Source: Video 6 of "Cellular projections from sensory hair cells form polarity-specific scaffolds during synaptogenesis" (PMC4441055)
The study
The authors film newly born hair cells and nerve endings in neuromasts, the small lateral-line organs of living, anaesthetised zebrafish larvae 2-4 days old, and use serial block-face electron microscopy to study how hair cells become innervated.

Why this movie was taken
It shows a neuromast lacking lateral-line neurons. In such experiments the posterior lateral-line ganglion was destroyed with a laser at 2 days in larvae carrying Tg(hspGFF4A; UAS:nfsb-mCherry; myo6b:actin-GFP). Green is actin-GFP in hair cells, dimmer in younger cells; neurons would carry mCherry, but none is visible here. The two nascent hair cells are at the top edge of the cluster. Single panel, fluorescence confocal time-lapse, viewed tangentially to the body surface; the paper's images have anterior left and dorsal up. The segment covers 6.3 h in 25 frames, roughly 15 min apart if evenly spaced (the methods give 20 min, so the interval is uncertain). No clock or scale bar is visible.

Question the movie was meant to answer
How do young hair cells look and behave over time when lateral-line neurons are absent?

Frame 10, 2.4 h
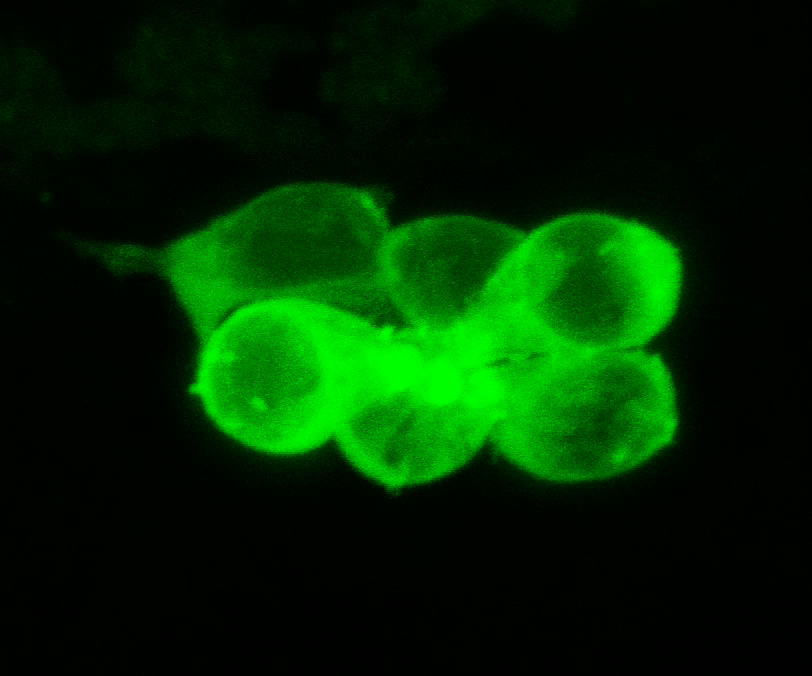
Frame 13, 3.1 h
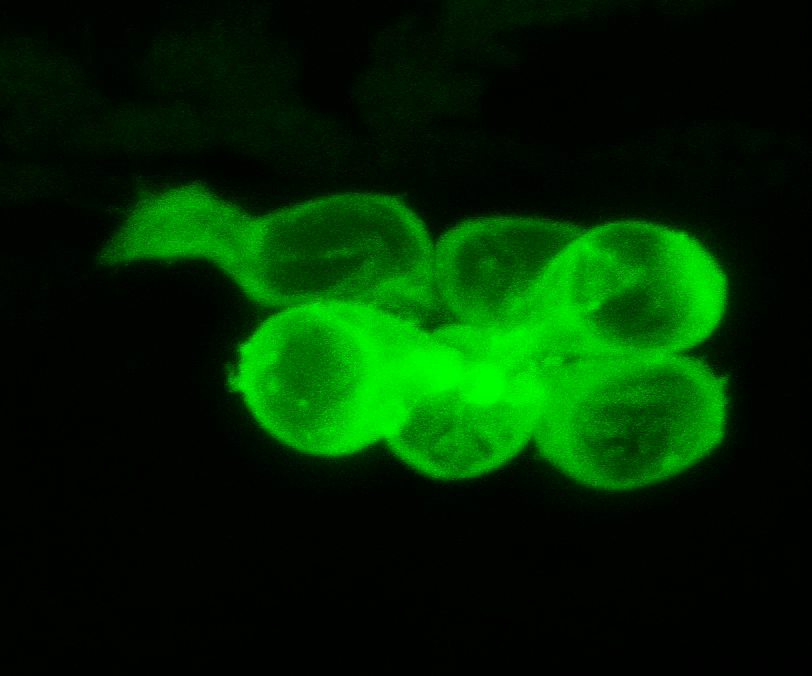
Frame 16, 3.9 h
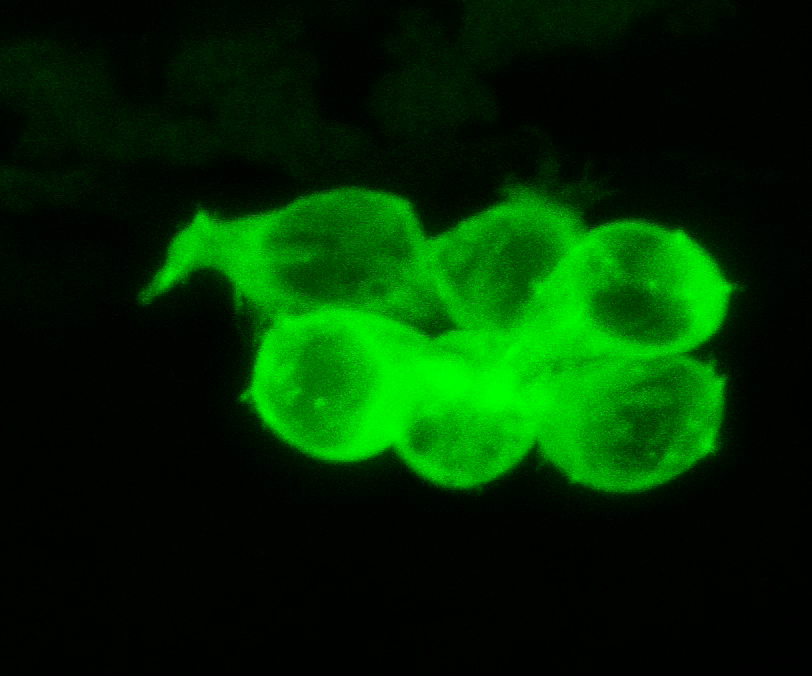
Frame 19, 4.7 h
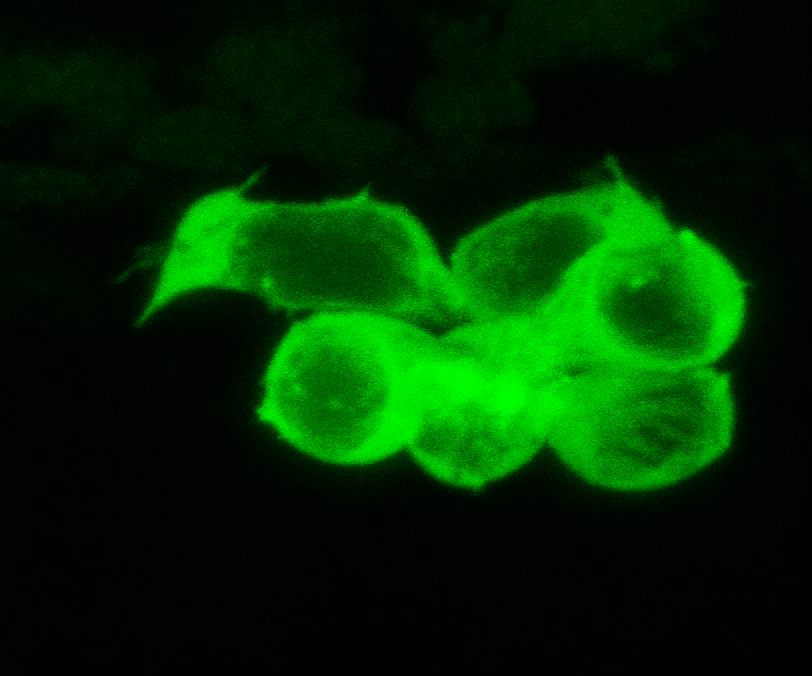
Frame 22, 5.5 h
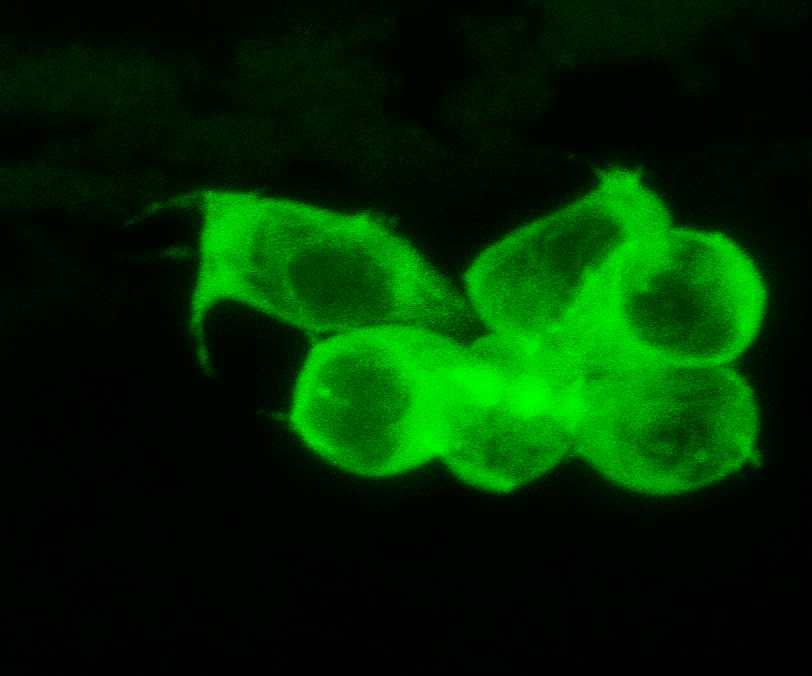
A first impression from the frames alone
The projection keeps returning to, or holding, nearly the same spot while its shape changes completely. Seen: from about 3.4 to 4.7 h the ventral tip stays at nearly the same place, about two-thirds to four-fifths of a mature-cell diameter anterior to the mature cell's edge. Meanwhile the projection changes from lobe to hook, kinked arm, triangle and broad front. At 5.0-5.2 h a ventral corner is still close to that spot relative to the mature cell. Inference: the tip may be anchored to an unlabelled structure, such as a supporting or mantle cell border, a basement-membrane feature, or glia or a nerve-entry site left after ablation. The notes describe the shape cycles but not this constancy, which argues against purely random probing. Successive processes might also reach the same place by chance.

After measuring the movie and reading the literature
Uninnervated hair cell's projection goes quiet at one place
In one lateral-line organ stripped of its nerve, the lower corner and front edge of one young hair cell's large projection stayed almost still for about two hours while the rest changed shape, but nothing shows that it was anchored there.

First, what is missing or went against the idea. An anchor would need tip depth, a label for neighbouring cells or matrix, and more than one ablated neuromast; none exists here. And the main statistical test I could run does not require an anchor: a random walk given the tip's own step sizes in their own order, and allowed to pick its quietest window, is as tight in 70-90% of runs over six frames, 6-15% over eight and 2.5-9% over ten.

What is seen. Young lateral-line hair cells send out transient basal projections that meet nerve endings. Here the nerve was destroyed and one of two nascent cells made a very large projection. From frame 14 to 23 its ventral corner stayed within about a tenth of a mature-cell diameter of one position, relative to the mature cells, while the shape went from lobe to hook to broad front. This is two frames longer than the first reader said. The front edge just above the corner was equally still (SD about 7 px), so a front is held or idle, not one tip. Over the full ten frames the position is steadier against mature cells than against the image, the skin or the cell's nucleus; over frames 14-19 the raw image does as well, because the neuromast hardly drifted then. The other nascent cell did not do this: its tip scattered about twice as far (0.21-0.22 D). By frame 24 the corner had moved 36-37 px, and by frame 25 it was gone.

What is inferred. I favour a quiet spell of one broad, slow projection (about 50%). Step sizes are clustered in time (shuffling them almost never reproduces the eight- or ten-frame quiet), so something slowed it, and adhesion or confinement among unlabelled supporting or mantle cells is a good rival (about 35%). A special landmark is less likely (about 12%): the authors' electron microscopy found no structure that seemed to shape projections, and the old nerve hole closed after ablation.

The source paper shows this condition in Figs 3G-I and 4D-E but does not mention the stillness. It reports lower stability without nerve. Different approximations of its stability rule give opposite answers for this cell, so I claim no contradiction.

In the nerve-bearing Video 2 a projection extends, retracts and extends again; in Video 3 a tip meets an afferent terminal. Neither could be tracked cleanly. The result is one real episode in one cell, cause untested.

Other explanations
1. Ordinary adhesion or confinement of the front among unlabelled supporting or mantle cells that move with the neuromast. About 35%. For: steadiest in the mature-cell frame over 14-23; the nucleus moves about 60 px toward the front between frames 15 and 22 while the front hardly moves; pointed corners joined by concave edges, a shape expected under tension (inference). Against: in frames 14-19 the raw frame does as well; not a wall, since the lobe of frame 12, the veil of frames 17-18 and later filopodia pass it; no neighbouring cell is labelled and no depth is available, so untested.
2. A discrete landmark (cell border, basal-lamina feature, glia). About 12%. For: narrow tip in frames 15-19. Against: a whole edge is still; source electron microscopy found no structure that appeared to play a role in the genesis or structure of projections. Nothing green is visible at the spot, but this is weak because such a structure would be unlabelled.
3. Former nerve-entry hole. About 2%. Against: reported closed after ablation. Its position in this fish is unknown.
4. Drift or registration artefact. About 1% for the 2D result: holds at three thresholds. Maximum projection can still hide tips at different depths.

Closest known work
Nearest: PMC4441055 (source, opened): same cells and condition, with size, direction, duration and stability of projections; reports them less stable without nerve. Left as new: one episode in one cell in which a corner and front stay still for 10 frames. PMC5997450 (passages opened): basal projections at 5-15 h used as a stage marker. PMC7806267 (passages opened): nascent siblings pivot about the tip of an apical protrusion; a held tip, but apical and earlier. PMC12848573 (passages opened): matrix gaps and Schwann cells guide regenerating axons; concerns axons. Other hits seen as titles and abstract openings only.

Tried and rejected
Tests the anchor claim needs that cannot be run here: depth of the tip (maximum projections only), a label for supporting cells, glia or matrix, and a second ablated neuromast. Test that went against it: the window-corrected, order-kept random walk. My first walk (0.4-2.7%) ignored window choice and is superseded.
Rejected: stage drift as cause over 14-23; fixed to own nucleus or skin. Inconclusive: visible structure at the spot. Failed: soma centre by inscribed disc, whose script also stopped before its second threshold; Video 3 tip tracking. Literature searches found no direct match.

